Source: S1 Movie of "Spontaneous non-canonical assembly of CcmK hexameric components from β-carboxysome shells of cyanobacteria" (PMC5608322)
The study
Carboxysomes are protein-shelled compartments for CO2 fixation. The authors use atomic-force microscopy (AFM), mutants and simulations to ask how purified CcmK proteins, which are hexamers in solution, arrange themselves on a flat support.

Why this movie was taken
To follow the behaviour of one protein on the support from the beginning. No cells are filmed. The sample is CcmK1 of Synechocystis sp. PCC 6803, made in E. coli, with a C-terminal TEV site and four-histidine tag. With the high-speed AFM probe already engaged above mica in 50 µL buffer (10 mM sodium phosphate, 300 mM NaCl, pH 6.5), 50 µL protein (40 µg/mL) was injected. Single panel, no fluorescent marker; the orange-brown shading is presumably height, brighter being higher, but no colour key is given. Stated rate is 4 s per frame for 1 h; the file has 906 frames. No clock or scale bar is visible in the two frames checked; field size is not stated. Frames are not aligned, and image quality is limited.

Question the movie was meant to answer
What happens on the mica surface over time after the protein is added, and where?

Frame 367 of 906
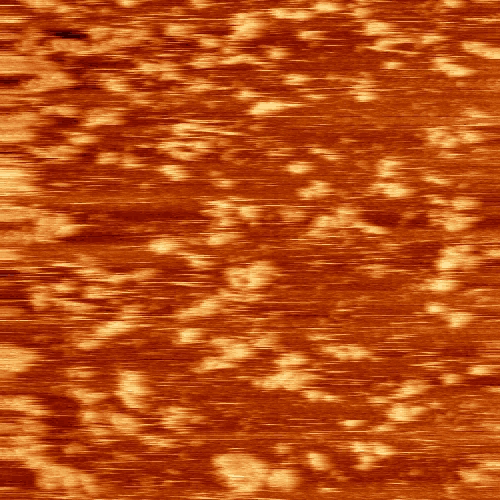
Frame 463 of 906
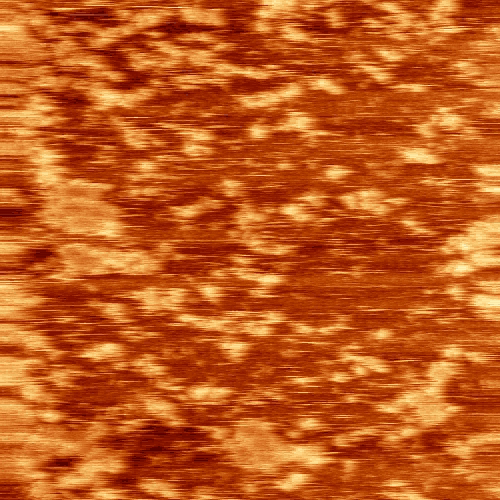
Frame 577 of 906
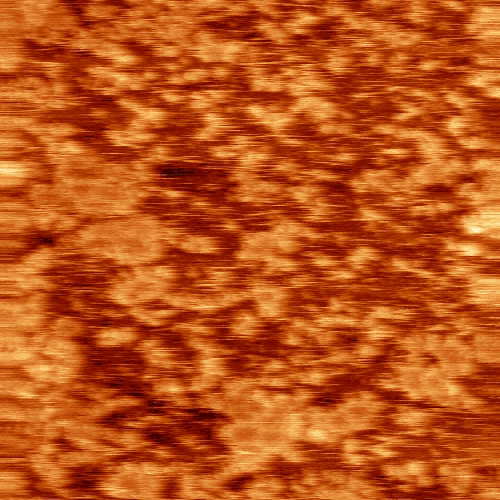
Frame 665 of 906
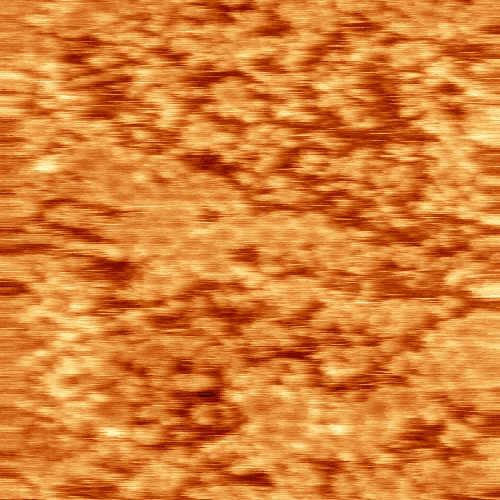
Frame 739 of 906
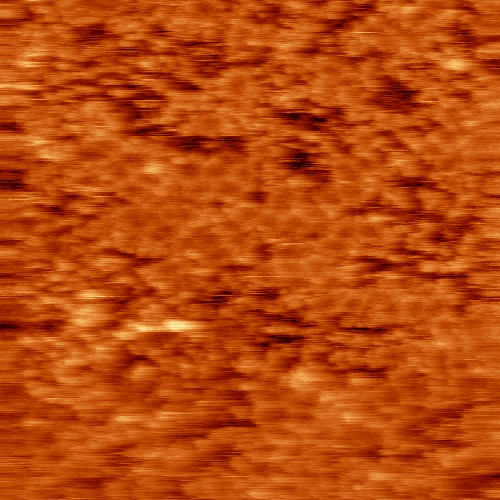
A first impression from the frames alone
Dished clusters stand alone before joining a patch: possible preformed mosaic units. Seen: at frame 367 an isolated rounded cluster has a faint central dip, and later similar ring-like clusters sit inside still-open areas, most clearly around frame 665. They resemble single mosaic cells or slightly larger units. Inference: the low centre with raised rim may be built into a free cluster, not created by crowding between neighbours, so the layer could grow partly by docking whole cells. The frame-367 example later broke up, so a free unit may be unstable. Examples are few and blur may shape them.

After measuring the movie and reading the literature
Free protein rings match chance groupings
Ring-shaped clusters of a carboxysome shell protein do appear alone on the surface, but in the first half of the movie no more often than chance groupings would give (1,039 against 1,178 in 100 frames), and neither of the two highlighted rings was seen to join a patch intact.

CcmK1 hexamers settle on mica, form small mobile clusters, and finally cover it with a mosaic of shallow dishes. The first reader saw ring-like clusters standing alone and proposed that they are ready-made dishes that later join a patch.

Limits first. The chance test covers frames 261-459 only; the second named ring lies later. Docking was not tracked at all patch edges, and one patch was followed.

The rings are in the pixels. At frame 367 a cluster has two rims about 20 px apart, with the dip still there at 369. A second ring at 663-665 has rims 20-23 px apart. Mature cells are about 26 px apart, so the size is roughly right. Of these 2 rings, 0 docked intact: the first broke up and the second was gone at 667, with the gap still open.

Over 100 frames I counted 1039 isolated rings, against 1178 in overlays of unrelated early frames at the same coverage, with equal depth and radius. Matched random scattering gave more still, 17.0 against 10.0 per frame. An earlier scatter at too low coverage gave fewer, 908. The detector recovered 50 of 50 implanted copies of the 367 ring and 43 of 50 synthetic dishes. One result points the other way: 8% of rings recur in the next distinct frame against 2-4% at long lags. Both nulls are imperfect, so a true minority cannot be excluded.

The lower-edge patch begins, at 309-331, as two free clusters of about 1.5 cell areas each with no averaged dip. One dip appears at 333-355, two by 381-409, three by 411-471, in both even and odd frames, while low surface surrounds most of the patch. An implanted-dip control shows the left cluster would have revealed a moderate dip; the right was too domed to judge. The clusters joined and grew in the same interval, so which of these matters, if either, is untested. That clusters join is seen; that they join as finished dishes is not.

The paper, the nearest work, already covers most of this: curved domains templating neighbours, isolated islands against crowding, flat-topped tile-sized spots, this very patch circled in S6 Fig, and free raised-border patches in simulation. In S2, free spots look domed by eye.

Conclusion: in the frames tested, rings are no commoner than chance, and preformed docking dishes are not supported. What is new is a count, so interest is low.

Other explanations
1. Free dished units that dock whole (first reader): about 7%. For: ring 1 is real and roughly cell-sized; two free clusters did join to make the lower-edge patch, so cluster-to-cluster joining occurs, but the left one had no detectable dip and the right could not be judged; the paper's simulation makes free raised-border patches. Against: no excess of rings in 261-459; 0 of 2 named rings docked. Other edges untracked.
2. A minority of true free dishes among chance rings, docking or not: about 25%. For: 8% against 2-4% persistence. Against: any particles staying two frames give this too; no separate depth or size population.
3. Dips arise only from crowding by surrounding protein: about 10%. Against: dips at 333-471 in 1 patch mostly surrounded by low surface; the paper's isolated islands. Neighbouring tiles inside the patch could still matter.
4. Display, drift or feedback artefact: clipping small in the patch (at most 0.3%); drift slow and locally aligned; scan streaks may shape single rings, untested.
5. Small clusters truly dished but blurred by the probe: about 30%, not excluded, especially in the right cluster. These rivals overlap and need not sum to one.

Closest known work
PMC5608322 (opened): nearest. Same movie; already reports tile-sized free spots, curvature without crowding, early circled patch, and free raised-border patches in simulation. Left as new: only the count against chance and the window in which dips appear in 1 patch.
PMC6372710 (opened, passages): high-speed AFM of Hoch_5815 hexamers, sheets forming by assembly and disassembly of hexamers; flat sheets, no dishes described in passages read.
PMC10109471 (opened, passages): bending of shell hexamers in simulation; CcmK1 sometimes almost flat on average; no surface-growth movie.
PMC7545167 (septins, abstract only): self-templating seen by high-speed AFM; analogy only.

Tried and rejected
A first detector demanding fully isolated components missed ring 1 because it touched a neighbour; it gave 91 real vs 173 null overall with coverage unmatched, and 31 vs 46 in 391-459 where coverage matched; replaced. The first scatter null had too low coverage (0.194) and fewer rings than real, 908 vs 1039; repeated at matched coverage. The scatter null's large surplus is not interpreted, because it ignores attraction and mobility. Whole-frame autocorrelation gave no clean lattice peak, so spacing came from marked centres. Implanted-dip control failed in the right early cluster, so no claim there. Not run: null for frames 461-720, automatic docking tracking, other patches, measurement in S2.

